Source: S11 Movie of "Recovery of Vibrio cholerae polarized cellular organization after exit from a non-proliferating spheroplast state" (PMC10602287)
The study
The authors use live video-microscopy to study the shape and internal organization of V. cholerae, a curved rod-shaped bacterium, in cells that have been turned into non-proliferating spheroplasts with L-arabinose and then returned to medium without it. They use drugs and a mutant to test the different cell-wall synthesis machineries.

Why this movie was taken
It shows the drug's effect on ordinary cells, not on spheroplasts. Exponentially growing cells of an N16961 derivative (strain EPV50) are filmed in M9 minimal medium with 1 mg/ml cefsulodin at 30°C. Cefsulodin is a β-lactam antibiotic that inhibits the bifunctional peptidoglycan synthases (class A PBPs), which are involved in cell-wall repair and reinforcement. Single grey-scale panel with no fluorescent marker described; by the general methods, cells are on an agarose pad and each bright-field image is reconstructed from a focal stack. One frame every 5 min, 167 frames; no clock or scale bar is visible in the frames seen.

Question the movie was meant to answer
What happens to the shape, size and growth of rod-shaped cells when the bifunctional PBPs are inhibited?

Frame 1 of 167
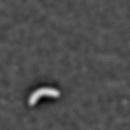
A single *Vibrio cholerae* cell starts the movie as an intact, curved rod, a shape held by its peptidoglycan sacculus, the thin meshwork between inner and outer membranes that withstands turgor. Work in this and other Gram-negative rods shows how that shape is maintained: the Rod complex, organised by MreB with RodA and PBP2, inserts new strands along the side wall so the cell lengthens at constant width; the FtsZ-directed divisome, with FtsW and PBP3, builds the new poles; and the periplasmic CrvA filament biases insertion to bend the cell. Class A PBPs, which both polymerise and crosslink glycan, work partly independently of these machines, repairing defects and reinforcing the mesh (in *E. coli*, PMC7002073). Cefsulodin blocks their transpeptidase site. *V. cholerae* needs at least one of its two, PBP1A or PBP1B (PMC8092314), and a lower cefsulodin dose is reported to inhibit only PBP1B (PMC4401780), so any loss of viability or shape at this high dose implies that PBP1A, or another PBP, is hit too. The experiment asks whether a rod can keep its width, divide and survive with little class A support.

For now the wall seems sound: the cell has nearly even width, smooth rounded poles, one continuous bend, and no bulge, bleb or loss of contrast that would signal a breach. No constriction is visible, so division has probably not begun. Whether the drug is already acting on its targets cannot be judged from shape this early.

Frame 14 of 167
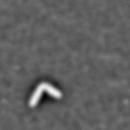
The cell is still elongating at nearly constant width, so the Rod complex probably continues to insert side-wall material despite the cefsulodin. Its contour is more than a quarter longer after roughly 65 minutes, which would double the rod in about three hours if it continued, though without an untreated control no slowing can be pinned on the drug.

The new length goes into a sharper bend: the smooth arc steepens gradually, and by the end two fairly straight arms meet at a kink near midcell. The poles barely move while the middle shifts outward, so the cell may be buckling as it lengthens between ends held by the pad. A forming septum could also act as a hinge, or midcell wall may be growing unevenly or yielding more easily. No clear constriction or gap separates the arms, so division cannot be claimed. The absence of bulging or lysis shows that the existing sacculus still bears turgor.

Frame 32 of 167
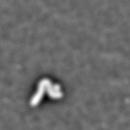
The cell's envelope gives way locally: a bump appears on the outer flank of one arm after about 150 minutes in cefsulodin and within five more minutes is a round bleb about as wide as the rod. It was absent 10 minutes earlier, so it appeared much faster than the rod lengthens. Turgor is probably pushing membrane through a gap, or stretching a weak patch, that class A PBPs would normally help repair. Bright field cannot show whether the bleb holds cytoplasm or only periplasm, or whether any wall covers it. Both arms keep their contrast, so the cell has not visibly lysed.

Before this, the cell lengthened only slightly, by little more than a tenth. Its poles stayed nearly fixed while the bend tightened and the arms took on reverse curves, which supports buckling over a septal hinge. The bleb lies roughly a fifth of the cell's length from one pole, away from the bend, so neither the bend nor midcell was where the envelope failed. In other work penicillin blebs *V. cholerae* mostly at midcell, whereas cefsulodin on a mutant lacking PBP1A blebs it almost only elsewhere (PMC4401780), which this site resembles. The nearby arm then curved more sharply, perhaps as the bleb relieved or redistributed wall stress.

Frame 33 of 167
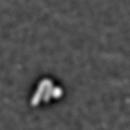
The wall failure now spreads into bulk transfer: within five minutes the bleb swells into a smooth sphere clearly wider than the rod. Its strong contrast suggests that cytoplasm is flowing into it through the breach, bounded by inner membrane, rather than only periplasm collecting under the outer membrane, though a sphere's greater thickness also raises contrast. The blebbed arm looks fainter than the other arm, fitting partial emptying or a slight tilt out of focus. The roundness points to a surface set by membrane tension, with little or no shaping sacculus.

That arm also swings inward and straightens, its pole moving away from the bleb until the two arms lie nearly parallel. This is far too fast for wall growth, so its sharp curve was probably elastic, released as the bleb emerged and turgor or contact with the pad changed. The rod outline persists, so its sacculus remains largely intact, and the cell has not visibly lysed.

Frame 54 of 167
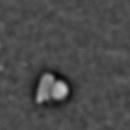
The cell survives the breach and now grows mainly through the bleb. Over about 105 minutes the bleb widens steadily by roughly two thirds, a four- to fivefold rise in volume if it is nearly spherical. That gain is about as large as the whole rod's volume, yet the rod keeps its outline, so transfer through the breach, which may explain the first rapid swelling, cannot account for it. Continued biosynthesis and membrane supply are likely, with water uptake contributing. Expansion without elongation suggests that the Rod complex is not imposing a cylinder there, though some disordered wall may cover the bleb.

The bleb loses contrast as it widens, and the rod fades too, consistent with diluted cytoplasm, although focus could contribute. The rod does not collapse or clearly shorten, so its sacculus still shapes it. Its arms close until the gap between them is barely resolved, perhaps because the bleb pushes against the nearer arm. No abrupt loss of contrast signals lysis, and no division is visible.

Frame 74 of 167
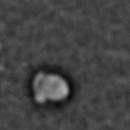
The cell body is now giving way to the bleb: the breach has probably widened, so part of the rod is being drawn into the swelling compartment. The decisive change takes at most 15 minutes, about halfway through these 100 minutes. The boundary between bleb and nearer arm disappears, that arm can no longer be followed, and the bleb broadens and dims. This abruptness suggests wall yielding and contents redistributing rather than growth alone, although the bleb may simply have slid over or flattened against the arm.

Slower expansion follows, leaving the bleb nearly half as wide again as at the start, so envelope and cytoplasm are probably still being added. It is now egg-shaped rather than spherical, so attachment to remaining sacculus, the pad or a patchy new wall may constrain it. The bend and far pole still project, indicating surviving rod wall. A dark patch between them could be depleted cytoplasm, a fluid-filled space or the gap between arms. The persistent contrast argues against lysis, and no division is visible.

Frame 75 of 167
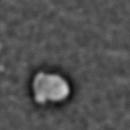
The cell holds its form over these five minutes: the swollen compartment keeps its egg shape and size, and the bend and far pole of the old rod still project from its side. The abrupt yielding seen earlier has therefore not resumed, and any growth is too slow to show in one interval. Remaining sacculus probably still anchors the rod remnant, while the membrane around the swelling, perhaps with some disordered wall, continues to hold the contents.

The patch between the rod remnant and the swelling is less distinct. Cytoplasm could be filling a depleted or fluid-filled space, or the gap between arms could be closing, but so small a change may equally be focus. The cell looks brighter overall, but so does the empty pad, so this is not evidence that its cytoplasm became denser. Neither lysis nor division is visible.

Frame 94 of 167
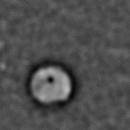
The cell loses the last visible trace of its rod form and becomes a nearly round, spheroplast-like body. Over about 95 minutes the old pole merges with the swelling first, then the bend flattens and the envelope beside it pushes outward, with small knobs there before the contour smooths. Penicillin-treated cells of this species also absorb their poles late, as remaining wall is degraded (PMC4401780); here, too, sacculus has probably been stretched or cut by hydrolases. One shallow indentation near the old pole suggests some stiffer wall or pad contact remains. Projected area rises by roughly a third, so the cell probably still makes envelope and cytoplasm, although flattening could contribute.

Within the last 15 minutes a small spot condenses inside the outline and darkens steadily. It forms at the end of a faint streak reaching in from the dim patch where the rod lay, close behind the knobs, so it may gather fluid from that patch or from an infolding of the envelope. In another movie of this study a similarly dark internal spot coincides with labelled periplasm, and spheroplasts of other bacteria form vacuoles as they enlarge (PMC7264237). Enclosed periplasm is therefore the likeliest content here, though unlabelled; a dense inclusion is possible. The dim patch persists, so its apparent filling earlier was probably focus. Neither lysis nor division is visible.

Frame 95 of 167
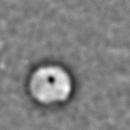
The cell keeps its rounded, spheroplast-like form over these five minutes, and its small internal compartment persists. The dark spot stays in almost the same place and is no wider than before, and its darkness was already at the limit of the rendering, so nothing shows that it is filling. It looks darker than the cell's rim only because the brighter rendering lifts the rim and not the spot. Its persistence through that change still makes a passing optical artefact less likely. Bright field cannot distinguish fluid from a dense inclusion or show whether the spot connects to the periplasm.

The envelope does not measurably expand, so any surface growth is too slow to show in one interval. The indentation near the old pole remains, consistent with a stiffer wall remnant or pad contact there. The cell retains its contents, with no visible lysis or division.

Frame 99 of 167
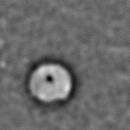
The cell stays a rounded, spheroplast-like body and is still enlarging slowly. Its projected area rises by about 6% over 20 minutes, a little in every frame, so its diameter gains about 3%. The envelope is therefore probably still gaining material, or stretching, without any rod-shaping pattern. The indentation near the old pole persists, so whatever holds the envelope back there, stiff wall remnant or pad contact, has not let go.

The internal compartment creeps a short way across the cell in small, consistent steps, even after allowing for drift of the whole field. It is therefore probably not fixed to one point on the envelope, though slow rearrangement of the surrounding cytoplasm could also carry it. It does not clearly widen, and its darkness is too saturated by the rendering to judge filling. The cell neither lyses nor divides.

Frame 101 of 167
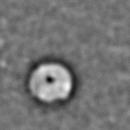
The cell holds its rounded form over these 10 minutes, with no lysis or division. Its projected area gains only about 1%, close to the measuring error, so the slow enlargement is neither confirmed nor excluded by so short an interval. The indentation near the old pole persists and looks marginally more sharply cut. If that is real, the membrane on either side is probably bulging slightly while a stiff wall remnant or pad contact holds the middle back, but a small focus change could do the same.

The internal compartment stops its earlier creep. It shifts by a small fraction of its own width in a different direction, away from the nearest flank, and looks slightly drawn out. The envelope of that flank may be moving outward and leaving it behind, or a change in its shape may move its apparent centre, so this adds little support for free movement through the cytoplasm. It does not clearly enlarge. The brighter cytoplasm accompanies a brighter pad, so it is no evidence of increased density.

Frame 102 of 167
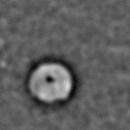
The cell holds its rounded, spheroplast-like form over these five minutes. Its envelope keeps the same diameter to within measuring error, so it still contains its contents under whatever turgor remains, and any surface growth is too slow to show in one interval. The indentation near the old pole persists but now looks slightly flatter, so its apparent sharpening in my last note was probably focus or frame-to-frame variation rather than membrane bulging around a stiff remnant. Its persistence still fits a local restraint, either leftover wall or pad contact.

The internal compartment stays essentially in place and remains slightly drawn out. It neither clearly enlarges nor continues its earlier creep, so this interval adds no support for a freely moving or filling vacuole. The cytoplasm looks dimmer, but so does the pad, which gives no evidence of dilution or leakage. Neither lysis nor division is visible.

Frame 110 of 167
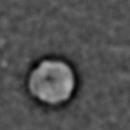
The cell keeps expanding and now reshapes its envelope. Its diameter rises by about 8% over 40 minutes, continuing the earlier slow enlargement, so surface is probably still being added or stretched without any rod-shaping pattern. The long-lived indentation near the old pole fills out over the first 20 minutes, meaning that restraint, a wall remnant or pad contact, has yielded. Meanwhile a notch deepens on roughly the opposite flank, where the outline was only slightly flattened, and envelope bulges beside it. Tension is probably being redistributed over a surface of uneven stiffness. The notch is too shallow and one-sided to call division.

The internal compartment stretches, then fades and becomes diffuse while the rim stays dark, so overall dimming cannot explain its loss. It may be emptying, flattening or joining the periplasm, or moving out of focus. This fits neither a steadily filling vacuole nor a stable dense inclusion well. The cell has not visibly lysed.

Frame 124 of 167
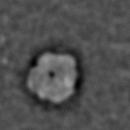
The cell keeps enlarging but no longer stays round: its envelope pushes out as several broad lobes separated by notches that hold back. Over 70 minutes it widens by roughly an eighth, steadily rather than in a burst, so biosynthesis probably continues. The notch noted earlier persists. The neighbouring flattened edge dips inward within about 35 minutes, and another flank then becomes concave. The likeliest cause is uneven resistance, with patches of residual or disordered wall restraining the surface while softer regions yield. Membrane added faster than volume at low turgor, or adhesion to the pad, could also scallop the outline. No lobe is pinched off, so this is neither division nor L-form-like budding.

The internal compartment regains a compact, sharply dark form and barely moves once field drift is allowed for. Its earlier fading was therefore probably focus or a passing shape change, not emptying or loss into the periplasm. The surrounding halo weakens, perhaps because the cell is flattening or its contents diluting, but the cell has not visibly lysed.

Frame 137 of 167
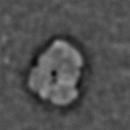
The cell's growth has become lopsided: one flank pushes out steadily while the rest of the envelope barely moves. Over 65 minutes the cell lengthens by more than a quarter but widens by under a tenth, turning from a lobed disc into a tapered body. The expanding flank is the edge that had dipped inward; it flattens, domes and then narrows toward a tip, so whatever held it back was not a lasting stiff patch. The notches on either side persist, and probably mark firmer wall or pad contacts between which softer envelope yields. The gain in area suggests continued biosynthesis, but the taper is no sign that rod shaping has resumed.

The dark compartment stays put, and a fainter second spot gradually appears beside it, perhaps a new vacuole or an extension of the first. A brighter band forms between these spots and the deepening notch, possibly a membrane fold or a boundary between lobes. It does not cross the cell, so it is not a division septum, and there is no visible lysis.

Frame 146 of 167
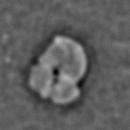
The cell keeps putting its growth into one lobe, which rounds up while the other lobes hold their size. A small nick in this lobe's flank disappears within about five minutes, leaving a smooth arc, so a local restraint there probably gave way and let turgor even out the surface. Slower outward growth follows, adding roughly 5% to both cell length and width over 45 minutes. The taper I described was therefore only partly lasting: one side stays straight up to a blunt corner, perhaps held by wall or pad contact.

The deep notch below the growing lobe persists, and the bright band running inward from it becomes sharper, supporting a fold or boundary between lobes. It ends near the two dark compartments, which stay put. Their position where the lobes meet makes a fluid-filled infolding at least as plausible as a free vacuole, though bright field cannot show a connection outside. No lobe separates, and the cell has not visibly lysed.

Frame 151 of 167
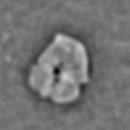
The cell's growing lobe loses its round form as its lower flank spreads outward over the deep notch. The flank first straightens over about 15 minutes; then, within five, a sharp corner juts past the neighbouring lobe, and it persists. A soft envelope under even turgor should round up, so the corner probably marks membrane pinned to the pad, or a stiff wall patch being pushed outward. Low turgor with excess membrane would also allow it. This makes the smooth arc I credited to turgor only a passing shape. The blunt corner at the far end also sharpens, while overall cell length and width rise by only a few percent, so reshaping outweighs growth.

The bright band beside the notch breaks up into a compact patch near the dark compartments, so I was too ready to read it as a stable fold between lobes; cytoplasm or membrane there may be rearranging. The compartments stay put. The cell has neither visibly lysed nor divided.

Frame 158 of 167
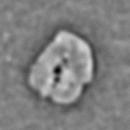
The cell's growing lobe fills out again, so turgor is probably still pushing on an envelope that yields unevenly. Over 35 minutes its outer flank moves steadily outward until it is level with the corner that had jutted over the deep notch, which loses its point. The far-end corner also broadens, and the small step toward the neighbouring lobe is almost smoothed away. Cell length and width each rise by about 5%, while the other lobes' far edges barely move. This filling weakens my suggestion of low turgor with excess membrane; the corner more likely marks a local restraint, from pad contact or a wall remnant, around which softer envelope expands.

The faint extension of the main dark compartment becomes a distinct third spot and shifts slightly into the growing lobe, while the second spot sharpens. Several fluid-filled vacuoles or a beaded membrane infolding could form this row, though focus may aid their definition. The deep notch does not advance as a septum, and the cell has neither visibly lysed nor divided.

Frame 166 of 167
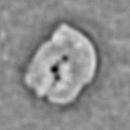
The cell is still growing, and now a little faster: over 40 minutes, length and width each rise by about a tenth, almost all of it in the same lobe. This lobe's outer flank swells steadily into a smooth arc, while its far corner advances and sharpens. The deep notch fills to a shallow step, so it was a local restraint that has since yielded, neither a septum nor a lasting stiff seam. The step toward the neighbouring lobe, which I called almost smoothed away, returns as a distinct shoulder, probably because firmer envelope or pad contact lags there.

The main dark compartment stays put, while the third spot becomes compact and shifts further into the growing lobe, joined to it by a faint bridge. That favours a beaded infolding or linked vacuoles, though a connection is not proven.

After nearly 14 hours in cefsulodin, this cell has lost its rod shape but kept enlarging, without visible division or lysis. Inhibiting class A PBPs thus appears to undermine wall integrity more than biosynthesis, though one cell without a control cannot establish this.

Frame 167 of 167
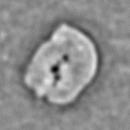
The cell's envelope evens out where the growing lobe meets its neighbour. Within five minutes the shallow step left by the deep notch becomes an almost straight slope: the lobe's overhanging corner draws in slightly while the recess beside it fills. This two-way movement suggests that a local restraint, pad contact or a wall remnant, let go and tension smoothed the surface, rather than new envelope being added there. The lobe's outer flank advances by only 1–2% of cell width, near the measuring limit, and the far corner holds, so growth itself barely shows.

The third spot stays joined to the main compartment by a faint bridge and looks slightly drawn out. A dark tail beyond the second spot becomes clearer, pointing roughly toward the small surviving notch on the opposite side. This modestly favours a beaded infolding over separate vacuoles, but the tail stops short of the envelope and focus could sharpen it. The movie ends without visible division or lysis.

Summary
A *Vibrio cholerae* cell keeps its curved rod shape because its peptidoglycan wall resists turgor. Other work assigns side-wall growth to the Rod complex and septation to the divisome, with class A PBPs filling gaps and reinforcing. Under cefsulodin, this cell first elongates by more than a quarter at nearly constant width (0–65 min) while its bend tightens, probably by buckling. At about 150 min its wall fails locally: a bleb emerges from one arm and within ten minutes becomes a sphere wider than the rod. Growth then shifts into the bleb. Around 5 h 15 one arm can no longer be followed, and by about 7 h 45 the last rod remnant has merged into a nearly round, spheroplast-like body containing a dark spot. From about 9 h the envelope expands unevenly, becoming lobed by 10 h and then growing mainly through one lobe, while the spot becomes a row. By 13 h 50 projected area has risen about fifteenfold, without visible division or lysis.

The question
The movie answers this partly: clearly for this cell, but not for cause or generality. When bifunctional PBPs are inhibited, the rod does not simply widen; it elongates modestly (frames 1–14), then breaches locally (31–33) and loses its shape through the bleb (54–94). Size keeps increasing: projected area doubles roughly every 3.5–4 h both before and after the breach and more than triples between frames 101 and 167, which suggests continuing biosynthesis, although flattening and water uptake may contribute. A drug-free cell regaining its rod shape in another movie of the study doubles its area in about 2–2.5 h, an imperfect control. The cell never visibly divides. This fits a repair role for these enzymes, with failed wall integrity preceding loss of shape, and matches reports that *V. cholerae* treated with class A inhibitors becomes spheroplasts that gain mass without dividing (PMC8092314). A cefsulodin-treated spheroplast in the same study also enlarges without becoming a rod. Still, one cell without an untreated rod or a wall label cannot show whether wall synthesis continues. Nor can it exclude off-target effects, and a lower cefsulodin dose is reported to hit only PBP1B here (PMC4401780).

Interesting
1. The cell develops one dark spot, then a row of three partly bridged ones (frames 92–167). Linked vacuoles or infoldings holding periplasm are likeliest: in another movie of the study a similar dark spot coincides with labelled periplasm, and a cefsulodin-treated spheroplast gains several such spots as it grows. I am confident that they persist and multiply, but only moderately of their identity. A periplasmic fluorescent protein, a membrane dye and electron tomography would distinguish these from dense inclusions.

2. The rod fails on the outer flank of one arm, about a fifth of its length from a pole and away from the tight bend, and that arm swings inward within five minutes (frames 31–33). Penicillin mostly blebs this species at midcell, but cefsulodin on cells lacking PBP1A blebs it elsewhere (PMC4401780), so side-wall endopeptidases may open the gap. The arm's curvature was probably partly elastic. My confidence is moderate for the swing and low for the cause, with one cell. Mapping many breaches against fluorescent D-amino acids and MreB, with and without CrvA or endopeptidases, would test this.

3. The enlarged cell grows mainly in one lobe, while notches hold and later yield (frames 110–167). Patchy residual wall or pad adhesion could explain this. So could periplasm pooled under the outer membrane: the study's cefsulodin-treated spheroplast has straight flanks and corners facing a faint outer arc. No such arc shows here, but the coarser pad texture could hide one. I am confident of the asymmetry, not the mechanism. Wall and outer-membrane labels, osmotic shocks and growth in microfluidic chambers without agarose would separate these.

